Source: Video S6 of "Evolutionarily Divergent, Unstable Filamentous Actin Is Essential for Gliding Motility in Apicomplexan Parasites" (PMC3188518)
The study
Toxoplasma gondii is a single-celled parasite that moves over surfaces by actin-dependent gliding. The authors compare parasite actin (TgACTI) with conventional actins and change residues predicted by modelling to affect contacts between actin subunits. Parasites keep their own actin and also carry a second copy fused to a degradation domain (DD), which accumulates only when the compound Shield-1 is added.

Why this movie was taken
It is one of a set comparing gliding of parasites expressing DD-wild type or DD-mutant actin; this one is filed under helical (corkscrew) gliding. The line is DD-G200S/K270M, in which two TgACTI residues are replaced by those of mammalian muscle actin. Parasites (RH strain tachyzoites) were treated with Shield-1 for 40 h, then filmed on glass coverslips in Ringer's solution. The image is a single greyscale panel; the imaging mode is not stated and no fluorescent marker is described for it. One frame per second for 60 s. No scale bar or clock is visible in the frames supplied.

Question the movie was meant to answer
How does a parasite expressing this altered actin move on glass, in path, turning and speed?

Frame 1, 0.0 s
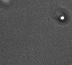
A Toxoplasma tachyzoite is a crescent-shaped cell about 7 µm long that glides without cilia or crawling protrusions. In the standard model, it secretes adhesins such as MIC2 at its apical end. Myosin A, anchored in the inner membrane complex beneath the plasma membrane, then pulls on actin filaments coupled to those adhesins, driving the cell forward. In other work, a helical glider runs along a clockwise arc while rolling about its long axis, then lifts its apical end and flips back to start again (PMC3906025).

Parasite actin was long thought to form only short, unstable filaments; newer work in vitro finds long filaments that turn over unusually fast (PMC10902351). The G200S/K270M copy carries muscle-type residues predicted to strengthen contacts between subunits, and Shield-1 has let it accumulate for 40 h beside the native actin. The test is whether this mixed actin pool still supports persistent, regularly turning movement.

No crescent-shaped parasite lies flat on the central glass yet, so gliding cannot be judged. One compact, highly refractile body sits in a dark surround; it could be a tachyzoite standing on end, which would hide its length, or a rounded cell or particle. A second, blurred object is cut off at the field's edge and may be another parasite. Later frames must show which of these is motile.

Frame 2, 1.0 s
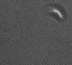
The refractile body was a tachyzoite standing nearly on end, and within one second it has swung down so that its curved body lies largely along the glass. One end of the crescent still sits where the compact body was, so the cell pivoted about that end more than it travelled; its opposite end is blurred and may still be raised. This settles the earlier doubt about a rounded cell or particle.

In other work, gliding tachyzoites stay anchored by the posterior end when upright, and helical gliders lift and flip between forward runs. The fixed end is therefore probably the posterior, with apical adhesins now able to engage the glass and couple to the actin–myosin motor. A single interval cannot distinguish a motor-driven flip from passive toppling, and forward gliding is not yet shown. The second object has left view, by moving away or leaving focus.

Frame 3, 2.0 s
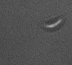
The parasite has reoriented sharply, probably by swinging and rolling about a tethered end. That end has shifted by less than a fifth of a body length, while the body has swung about 65° counterclockwise around it and the crescent's bend has reversed. A flat swing about that end would have kept the convex edge on the same side, so the cell must also have rolled by about half a turn or lifted over. The raised end has come into better focus, so more of the body now lies along the glass.

In other work, helical gliders end each forward run by lifting the apical end and flipping back onto the other side (PMC3906025). This could be the tail of such a flip that began before filming, although its drive is inferred and passive settling could contribute. The alternative, that the tethered end was really the front and the cell slid a body length around a tight bend, would need about 6 µm/s if the cell is 7 µm long, several times the usual gliding speed. The posterior-anchor reading is therefore favoured. Net forward progress remains unproven.

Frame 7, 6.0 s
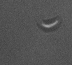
The tachyzoite is now gliding forward, the first clear net progress. It slides along its own curve: the leading end extends the arc while the trailing end is drawn in along roughly the path the body already occupied. Passive drift would not be expected to turn the cell along its own curve, so myosin pulling on actin coupled to adhesins is probably driving this. The leading end is therefore probably apical.

The advance is slow and fairly steady, about a quarter of a body length in 4 s. That is roughly 0.4–0.5 µm/s if the cell is 7 µm long, below the 1 µm/s or more often reported for gliding tachyzoites. This could be a slow start after the abrupt reorientation or an effect of the altered actin pool; one brief run cannot tell.

The bend stays on the same side, so no new roll is evident. A curved run fits either circular gliding or the forward phase of helical gliding.

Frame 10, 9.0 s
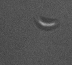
The tachyzoite keeps gliding along its own arc, so the earlier advance was sustained rather than a single shove. Its leading end carries the curve onward while the trailing end passes through places its body had just occupied, and the long axis has turned about 20° in 3 s. This coupling of advance and turning supports motor-driven gliding, with the mixed actin pool still probably transmitting force to surface adhesins.

The cell covers about another quarter of its length, near 0.5–0.6 µm/s if it is 7 µm long. That is similar to the previous run or slightly faster, with the final second perhaps the quickest.

The path curves clockwise in this view, and the crescent stays bent to the same side, so no roll is visible. In other work, clockwise arcs accompany helical gliding and counterclockwise ones circular gliding. The direction therefore favours the forward phase of helical gliding, provided the image is not mirrored; another flip would be stronger evidence.

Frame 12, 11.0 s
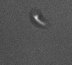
The tachyzoite accelerates along its clockwise arc, then seems to begin lifting or rolling its front. Its body advances about half a length in 2 s, roughly 1.5–2 µm/s if the cell is 7 µm long, about three times the earlier pace. The earlier slowness was therefore not a fixed limit set by the altered actin pool: the mixed actin can still support brisk gliding in this cell.

In the first second both ends advance and the long axis turns about 20°. In the next, the trailing end keeps closing in while the leading end slows, so the crescent looks shorter and straighter, and its front becomes compact and highly refractile, as the upright cell did at the start. The apical end is probably tilting off the glass while attachments farther back still drive the body forward. A roll beginning about the long axis would also flatten the visible bend; defocus alone would not move the trailing end. The bend has not reversed, so no flip is complete.

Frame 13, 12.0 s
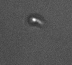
The tachyzoite has interrupted its forward run and is probably rolling about its long axis with its front lifted. Instead of extending the clockwise arc, the leading end has swung back toward the formerly convex side, turning the body's axis about 20–25° the opposite way. The trailing end shifts less. The visible body shortens further, to about three quarters of its length when flat, and its front is now a compact, highly refractile spot, strengthening the earlier reading of a tilt off the glass.

The faint rear portion now seems to bend slightly the other way, as expected if the rigid crescent is turning over. In other work, helical gliders lift the apical end in this way after a clockwise run and then flip (PMC3906025), so the mixed actin pool may support this step too. However, a front detached from the glass could also swing passively about rear attachments. A flattened crescent with the opposite bend, followed by renewed gliding, would confirm a completed roll.

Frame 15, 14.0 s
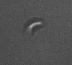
The tachyzoite has turned over: it now appears as an open crescent bent the opposite way from its clockwise run. A rigid curved body swinging flat on the glass could not reverse its bend, so the cell must have rolled by about half a turn, which strengthens the earlier reading of a roll.

The turnover was uneven. For the first second the compact, refractile front barely moved while more of the body came into view. In the next, the front swept round by more than half a body length, turning the long axis about 50° counterclockwise, while the rear stayed almost in place. The front was therefore probably raised and pivoting on rear adhesions. Its tip is still blurred and the visible body is still shorter than when flat, so the front has probably not settled.

This matches the lift and flip of helical gliders in other work, and a DD-wild-type helical glider in the same study shows the same reversed crescent just after its front lifts. The swing could still include passive toppling. With the rear nearly stationary, renewed gliding is not yet shown.

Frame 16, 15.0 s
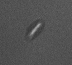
The tachyzoite is still rolling: its crescent has lost its visible bend and now appears as a nearly straight rod. This fits roughly a further quarter-turn about its long axis, so that the curved body is seen edge-on with either its middle or its ends raised from the glass.

The middle of the body has moved toward its former concave side, and the presumed front has swung another 20–25° counterclockwise, the same direction as before. The presumed rear has barely shifted, so it is probably still attached. Most of this change is roll and pivot, not forward gliding.

The continued swing in one direction suggests motor-driven torque, perhaps from actin–myosin pulling at the remaining rear contacts, but passive rocking about the rear attachment or temporary body straightening remains possible. A DD-wild-type helical glider in the same study passes through the same straight, edge-on stage during its flip, which favours a normal step of the helical cycle. The next bend and any rear advance should distinguish helical progress from pivoting in place.

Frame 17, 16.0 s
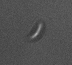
The tachyzoite has rolled roughly another quarter-turn: the straight, edge-on rod of a second ago is again an open crescent. A rigid curved body would recover its bend this way, so the earlier alternative, that the cell itself had straightened, is now less likely.

One end, probably the still-anchored rear, has hardly moved, while the middle and the other end have shifted sideways by a small fraction of a body length. If that identification is right, the bend is back on the side it had during the clockwise run, ready for another forward arc. The cell would then have either completed a full revolution since that run or rolled halfway over and back; the outline alone cannot tell these apart. The still end looks fainter and softer, so it may sit slightly off the glass.

Actin–myosin torque through the remaining adhesions could drive the roll, but passive rocking is not excluded. The body has not slid along its own curve, so forward gliding has yet to resume.

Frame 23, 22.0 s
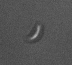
The tachyzoite makes a short forward slide and then stalls, so gliding resumes only briefly after the roll. Over the first two to three seconds the presumed rear is drawn in along the body's own curve and the leading end edges onward. The cell covers about an eighth of its length, near 0.4 µm/s if it is 7 µm long. The path is again clockwise, which supports the earlier identification of front and rear and fits another helical forward phase. The bend also deepens slightly, probably as the body finishes settling from its roll.

For the last three seconds the cell holds its place and keeps its bend, with only flicker-sized shifts. It therefore probably remains attached, but without net traction. Adhesins may not be coupled to enough actin filaments, or strong rear adhesion may resist the motor. The altered actin could contribute, but native parasites also glide in fits and starts, so this pause alone cannot show it.

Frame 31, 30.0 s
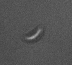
The tachyzoite resumes its clockwise glide, so the stall was a pause rather than a loss of motility. Over the first 5 s its leading end creeps onward while its rear is drawn along the body's curve, at only about 0.2–0.3 µm/s if the cell is 7 µm long. This is much slower than its earlier burst. Since this same cell has glided briskly, the limit is probably how many adhesins are gripping the glass and coupled to actin, rather than a fixed ceiling set by the altered actin.

In the last 3 s the cell turns faster, about 15°, after roughly 10° in the previous 5 s. Now the rear swings outward, off the track its body had occupied, while the front advances little. Rear adhesions have therefore probably slipped or released, letting the body pivot about contacts nearer its front. The bend also opens slightly, which could mark the start of a roll, but it keeps its side, so no flip has occurred.

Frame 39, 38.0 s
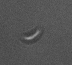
The tachyzoite stalls again, then creeps forward, so it remains attached but converts little motor force into travel. For about 5 s its position and bend change by scarcely more than the frame-to-frame jitter. From 35 s the rear slides in along the body's curve while the leading end edges onward, turning the axis about 5° clockwise. The whole interval gains roughly a tenth of a body length, near 0.1 µm/s if the cell is 7 µm long; even the final creep is only about 0.2 µm/s.

The rear's outward swing did not continue, so it was not visibly the start of a roll. Rear contacts have probably re-formed, and the motor may be working against them with few adhesin–actin linkages engaged. Loss of productive filaments from the mixed actin pool is another possibility, but the movie cannot separate it from sticky adhesion.

The bend keeps its side, so this slow arc has not led to another helical turn.

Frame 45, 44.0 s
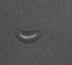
The tachyzoite recovers traction and glides forward again, so the near-stall did not reflect a lasting loss of its motor or of usable actin filaments. Its leading end extends the arc while its rear draws in close to the body's existing curve. Front and back advance together, unlike the earlier rear slip, suggesting that adhesin–actin linkages are again moving the whole cell.

The cell covers about a quarter to a third of its length in 6 s, averaging 0.3–0.4 µm/s if it is 7 µm long, and turns roughly 25–30° clockwise. Progress builds unevenly: a creep near 0.25–0.3 µm/s to 42 s, with only the second before 42 s almost still, then a faster slide near 0.5 µm/s that supplies more than half the turn. Such a ramp would fit sticky contacts yielding or more adhesins engaging, with myosin tension then moving the cell more freely, although fluctuating actin assembly could also produce it.

The bend keeps its side throughout, so this remains a slow clockwise forward phase, without another roll.

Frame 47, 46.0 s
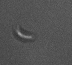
The tachyzoite speeds up along its clockwise arc, so the pulses of the last few seconds have built into a sustained glide. Both ends advance together, with the rear following the body's own curve, as expected when adhesin–actin linkages carry the whole cell without a dragging rear. The cell covers about a quarter to a third of its length in 2 s, near 1 µm/s if it is 7 µm long, and turns about 25°, the second half perhaps slightly faster. This is roughly double its recent best pace and again argues that the slow spells were not a fixed limit of the mixed actin pool. Release of sticky rear contacts probably helped.

The front tip now fades into a faint streak curving toward the inside of the arc, and the brighter part of the body looks slightly straighter. The apical end may be starting to lift, as it did after the earlier burst, although defocus halos could contribute. The bend keeps its side, so no roll is established.

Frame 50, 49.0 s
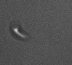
The tachyzoite is probably lifting its front off the glass, entering a second helical turn much as it did after its first burst. The rear slides forward by about two fifths of a body length in 3 s, near 1 µm/s if the cell is 7 µm long, while the front advances only about half as far. The visible crescent therefore shortens by about a sixth and straightens, and in the last second its front condenses into a bright, refractile spot. This strengthens the earlier suspicion of apical lifting, since defocus alone would not draw in the rear.

Contacts behind the front are probably still coupled to actin and myosin, pushing the body up into the tilt. The axis turns about 20° clockwise, nearly all in the first 2 s; in the last second the cell still slides but scarcely turns, as expected if the front no longer steers along the glass.

The repeated sequence of fast glide then lift suggests that the mixed actin pool can re-enter the helical cycle, though only after a long, halting run. The bend has not reversed, so no roll is complete, and the front could still settle back.

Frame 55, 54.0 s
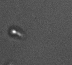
The tachyzoite goes further into its second lift, raising its front and probably starting to roll. The front did not settle back: it holds nearly still to 51 s, condensing into a round, highly refractile spot, as the upright cell did at the start. The rear creeps in behind it, and the visible body becomes nearly straight and about a fifth shorter. Rear contacts probably still transmit actin–myosin force, though far less briskly than in the glide before.

The front then swings toward the formerly convex side in two steps, about 7° by 52 s and another 15° in the last second, against the clockwise arc, while the rear slides slightly inward. The first turnover began with the same reversal, so the mixed actin pool probably supports this step repeatedly. This lift takes several seconds longer, however, perhaps because fewer adhesins are engaged or the rear grips too firmly.

Any opposite bend is still too slight to show a roll, so tilting with passive swinging remains possible. A blurred object entering at the field's edge may be another parasite.

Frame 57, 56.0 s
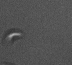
The tachyzoite has turned over a second time: the crescent is again bent opposite to its clockwise run. A flat swing could not reverse the bend, so the body must have rolled by about half a turn, which settles the earlier doubt. For the first second the raised front and rear barely move. In the next, the front swings about 40° counterclockwise while the rear stays nearly fixed. The front tip is still blurred and the visible body remains about a fifth shorter than when flat, so the front is probably still raised. Tension on rear adhesions may have built until the body tipped over, although passive swinging could contribute. No new glide has begun.

This repeats the turnover at 14 s, so the mixed actin pool can probably support the helical cycle. The reversed crescents are 42 s apart, against about 13 s for the earlier cycle if the reorientation at 1–2 s was also a flip, yet the rear advanced a similar distance in both, about 1.1 and 1.3 body lengths. A DD-wild-type helical glider in the same study lifts about every 4–6 s and also travels roughly a body length per cycle. Halting traction, rather than a failed roll, therefore probably stretches the cycle in time.

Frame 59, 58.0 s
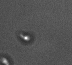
The tachyzoite does not settle after its second turnover; it keeps rolling, then rears up and swings over its rear. By 57 s its bend has opened, as it did one second after the first turnover, consistent with a further partial roll. In the next second the presumed rear stays within about a fifth of a body length of its spot, while the rest of the body crosses to its other side, swinging roughly 130°, probably counterclockwise. The visible body is now only a little over half its flat length, ending in an intensely refractile spot, so the front is tilted steeply off the glass.

Rear adhesions are probably a pivot around which the cell swings, perhaps driven by actin–myosin torque. In other work, upright tachyzoites twirl clockwise on the posterior end (PMC3906025); if this swing took the shorter, counterclockwise way, it is better read as an overshooting flip than as standard twirling, but one-second sampling cannot exclude the longer clockwise way round. This is fast reorientation, not forward glide, and passive swinging could contribute. A second refractile body, probably another parasite, has moved into view; its different direction argues against simple field drift, though local flow remains possible.

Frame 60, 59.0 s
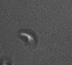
The tachyzoite lowers its raised body toward the glass, ending its second reorientation facing roughly back the way it came. The presumed rear stays within a small fraction of a body length of its spot, so it is probably still anchored. The refractile spot opens into a longer crescent, but the far end remains blurred and forked and the body is still short, so the front is probably not fully down. If front and rear are identified correctly, the bend is back on its clockwise-run side, as after the first turnover, but the heading has swung about 190° since the lift at 49 s, against about 105° in the first turnover. Rear-anchored torque followed by passive settling would explain this, and no new glide is visible. The neighbouring body has mostly left view.

Over the minute, this cell made halting clockwise glides, from near standstill to about 1–2 µm/s if it is 7 µm long, separated by two full turnovers. The mixed actin pool therefore probably supports helical motility, but irregularly. A DD-wild-type helical glider in the same study cycles far faster and more regularly once under way, yet it also sat still for its first 9 s. One cell, retaining native actin, cannot show whether the altered actin causes the halting.

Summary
A Toxoplasma tachyzoite glides when, in the standard model, myosin A pulls on actin filaments coupled to adhesins gripping the glass. Here native actin is mixed with stabilised DD-G200S/K270M actin. The cell stood nearly on end at 0 s, then swung down and rolled by 2 s, possibly the tail of an earlier flip. It glided along a clockwise arc, slowly to 9 s and in a brisk burst to 11 s, when its front lifted. By 14 s it had turned over, reversing its bend around a nearly fixed rear, and further rolling restored the bend by 16 s. From 16 to 44 s it made a halting clockwise run, with stalls near 19–22 s and 31–35 s and an outward rear slip just before 30 s. It sped up from 44 s, held about 1 µm/s as its front began to lift by 49 s, and turned over again by 56 s. At 58 s it reared steeply, and at 59 s it was settling with its bend back on the clockwise-run side but facing roughly back the way it came. Actin–myosin drive is inferred, not seen.

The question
The movie answers partly. The path is clockwise arcs separated by turnovers at 12–16 s and 52–59 s. This fits helical gliding as described elsewhere: a clockwise run, an apical lift and a flip back (PMC3906025). The bend reversals at 14 and 56 s are the best evidence for rolling. Turning is irregular in time: the reversed crescents are 42 s apart, against about 13 s from the probable flip at 1 s to the one at 14 s. Travel per cycle was nearly the same, about 1.1 and 1.3 body lengths. A DD-wild-type helical glider in the same study lifts about every 4–6 s and travels roughly a body length each time. Speed ranged from near zero (31–35 s) through 0.2–0.6 µm/s in most runs to about 1 µm/s (44–49 s) and 1.5–2 µm/s (9–11 s), assuming a 7 µm cell without a scale bar. The direction of roll is unresolved. The two wild-type movies checked also contain pauses, so one cell of each kind cannot assign the halting to the altered actin.

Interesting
1. Both front lifts followed the fastest glides (9–11 s and 44–49 s), and the distance per cycle changed little while its duration tripled. The turn may be set by distance glided, with fast traction behind a front that has lost its grip pushing the body up. Confidence is low to moderate, with two cycles. Test: track many cells for speed and distance before each lift, while imaging contacts by interference reflection or TIRF.

2. The presumed rear stayed nearly fixed during both turnovers, and rolling continued past the first half-turn. The first turnover swung the heading by about 105°, the second by about 190°, so the cell ended facing backwards. A rear adhesion may act as a pivot that lets motor torque reset the bend, and the second flip may have overshot. I am fairly confident of the pivot, less of active torque or of the path taken between 57 and 58 s. Test: image an apical marker in 3D at higher frame rate, then add cytochalasin D or deplete myosin A to expose passive tipping.

3. The long run was stop–go, with a rear slip before 30 s. Persistent rear adhesion could hold the cell until tension breaks it; alternatively, usable filaments fluctuate. Confidence in the cause is low. Test: compare pause length and cycle time in many DD-wild-type and mutant cells, with and without Shield-1, vary surface stickiness, and measure traction forces alongside an actin reporter.

